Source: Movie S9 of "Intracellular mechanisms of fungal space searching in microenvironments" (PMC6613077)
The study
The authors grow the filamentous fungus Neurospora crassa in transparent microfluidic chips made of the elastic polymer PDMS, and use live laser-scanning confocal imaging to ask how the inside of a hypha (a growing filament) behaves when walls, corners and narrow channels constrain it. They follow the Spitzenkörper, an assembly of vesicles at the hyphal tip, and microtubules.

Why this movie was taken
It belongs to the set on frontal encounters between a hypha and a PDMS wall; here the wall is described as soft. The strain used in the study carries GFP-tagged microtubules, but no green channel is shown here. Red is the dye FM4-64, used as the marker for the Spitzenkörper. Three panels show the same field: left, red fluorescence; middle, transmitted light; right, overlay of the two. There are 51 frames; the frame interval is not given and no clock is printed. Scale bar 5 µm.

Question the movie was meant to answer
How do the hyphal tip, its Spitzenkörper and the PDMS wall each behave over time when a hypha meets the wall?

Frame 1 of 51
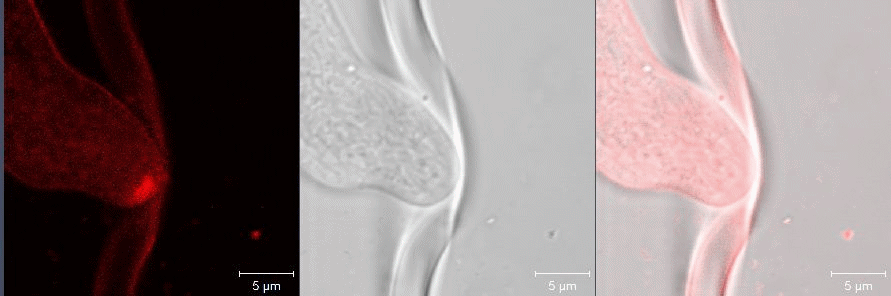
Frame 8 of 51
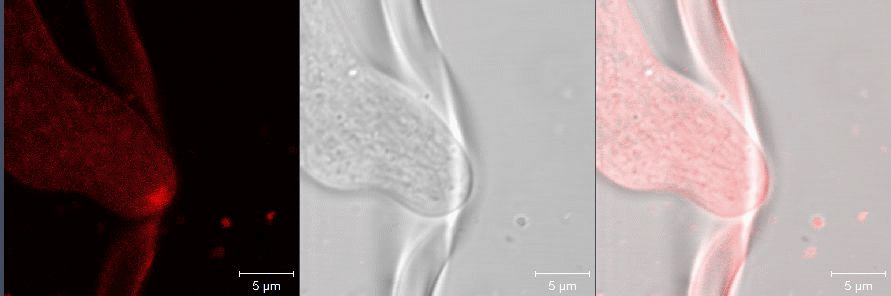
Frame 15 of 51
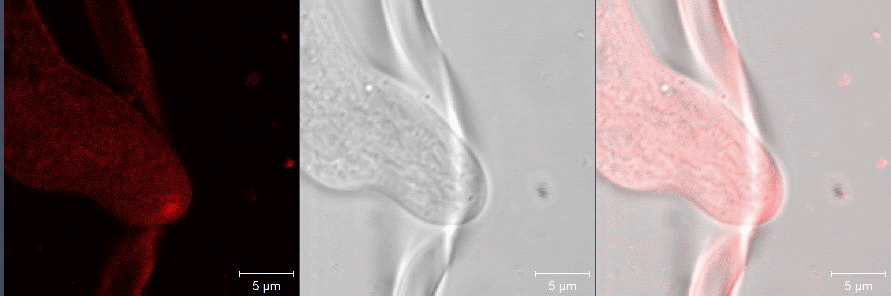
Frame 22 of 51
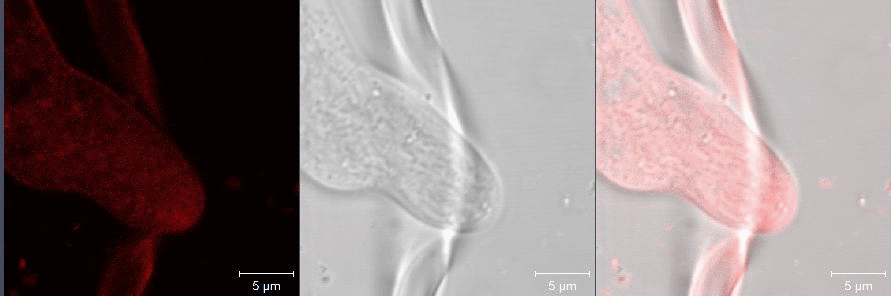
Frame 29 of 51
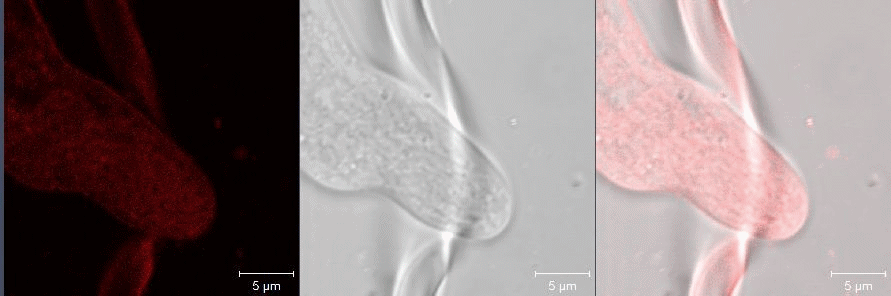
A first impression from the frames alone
The apex grows fastest when the Spitzenkörper has already lost much of its signal, and keeps growing after it disappears. Seen: the rim advances slowly during contact (roughly 0.1 µm per frame up to about frame 6). It then advances about twice as fast from about frames 6 to 18, and slows gradually afterwards. FM4-64 in the Spitzenkörper falls throughout, to about half its starting contrast by frame 15, and no focus remains by frame 29. Extension goes on to the end. Established: a compact Spitzenkörper usually accompanies fast, directed growth. Inference: release from the wall may control speed at first, while loss of focused secretion slows the tip only later, once stored wall material or vesicles are used up. Alternatives are a tilting tip, an out-of-plane cluster or light damage.

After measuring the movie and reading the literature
Tip growth outlasts its fading vesicle cluster
In one filament pushing past a soft wall, the tip vesicle cluster fades and disappears while growth goes on at a slower apparent speed; the reported doubling of speed on release from the wall does not appear along the filament's own growth direction.

Limits first: this is one hypha in one movie, without a clock or z-stack. A clean cell edge cannot be followed under the bright wall band in frames 5-12, and no second FM4-64 wall encounter was among the four movies opened. Cause is therefore untested.

A Neurospora hypha meets a soft PDMS wall and grows past its edge while its Spitzenkörper fades. The fading is real: signal above the cell body drops to 51% by frame 15, and the last focus goes at about frames 21-23. The body dims only from 63 to 53 by frame 29. In open growth (S1) absolute tip signal halves over about 48 frames, yet the focus keeps its contrast and the tip advances steadily; contrast does decline later in S1. Growth after loss is also real, at about 0.12-0.14 µm/frame.

The reported doubling of speed is not supported. A red-threshold rim does show it, for example 0.082, 0.185 and 0.208 µm/frame at 45° for frames 1-6, 6-12 and 12-18, and maximum normal rim speed rises from 0.088 to 0.262. But the wall takes up dye, and that contour lies on the wall early on. The Spitzenkörper itself travels at 0.204, 0.205 and 0.233. The edge in front of it, at 45°, moves at 0.274, 0.215 and 0.208, with similar values at 40° and 50°. The free flank is already moving in frames 1-6. At 30°, closer to the wall, there is a slight rise, 0.185 to 0.217. So the wall holds back the side facing it, while the growth axis shows no slow start. A 10-15% rise remains possible. I withdraw my transmitted-light track at 50°, which switched features.

What remains is a later slowing: 0.231, 0.180, 0.139 and 0.115 µm/frame over frames 12-18, 18-24, 24-30 and 30-40, coinciding with loss of the last focus. Coincidence in one event is not cause. Reversing rim contrast suggests the tip moves in depth; the red edge stays sharp until about frame 28, which argues against defocus as the main reason for the loss.

The paper already reports disappearance in this movie and growth without a Spitzenkörper in hit and split, illustrated in Fig. 4, S21 and S23. It does not plot speed against Spitzenkörper signal, and says collisions bring no delay. Partial uncoupling in narrow channels and a shape-rate correlation across hyphae are known. Only a single speed course is new; interest is low.

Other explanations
1) Release from the wall doubles apex speed: about 12%. For: red-threshold rims at 0-45° and maximum normal speed. Against: Spk centroid and half-fall edge at 40-50°. A restraint limited to the side facing the wall remains likely.

2) Stored wall material or vesicles delay the slowing: about 10%. Against: rim speed drops in 18-24, when the last focus goes (30°: 0.231 to 0.180). Not tested directly.

3) Spk leaves the focal plane, or tilt shortens projected speed: about 25% for loss, about 40% as a contributor to late slowing. For: transmitted rim contrast at 35° goes from -45 (frame 11) through near zero (21-23) to +45 (37-39); S8's daughters cross the wall out of the focal plane. Against: red edge stays sharp (about 0.36-0.46 µm) in frames 9-28, blurring only from about 33. The wall fringe confounds rim contrast.

4) Bleaching or light damage: about 10% as main cause. Body falls 63 to 53 by frame 29. In S1 absolute tip signal halves over about 48 frames, while tip/body stays near 3.6-3.4 and the tip advances steadily, about 3.1 px/frame. But S1's ratio later drops to about 2.2-2.4 by the end of its 153 frames, so slow relative loss also occurs without a wall. Settings may differ.

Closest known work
Nearest: PMC6613077 (source, opened). Same movie, Spk loss and growth past the wall. Left as new: only the measured speed course in this one hypha, including slowing after loss.

PMC8092280 (opened, passages): N. crassa in 1 µm channels; CHS-1-GFP focus disperses on entry and those hyphae stop growing; another kymograph shows comparable rates before and in the channel (200 and 245 µm/h) and a drastic drop after exit, where signal is diffuse. Different marker, geometry and time scale.

PMC12704382 (opened, passages): Botrytis, rounder vesicle cluster goes with faster elongation (r=0.769, n=13 hyphae); hyphae without a compact Spk still elongate; none changed rate during recording.

PMC4371639, PMC7488538: search results only, not opened.

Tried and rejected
Template registration on wall patches and a spot: unreliable, as the hypha moves or covers them. Red-threshold rim: reproduces the slow start but lies on dyed wall early. Lower-flank column minimum: noisy. Transmitted 50° track: withdrawn after audit. Half-fall edge at 55-60°: tracking failures. S7 automatic ratio: mis-segmented in several frames. S15 as companion to S9: different scene. Speeds after frame 40: jumps.

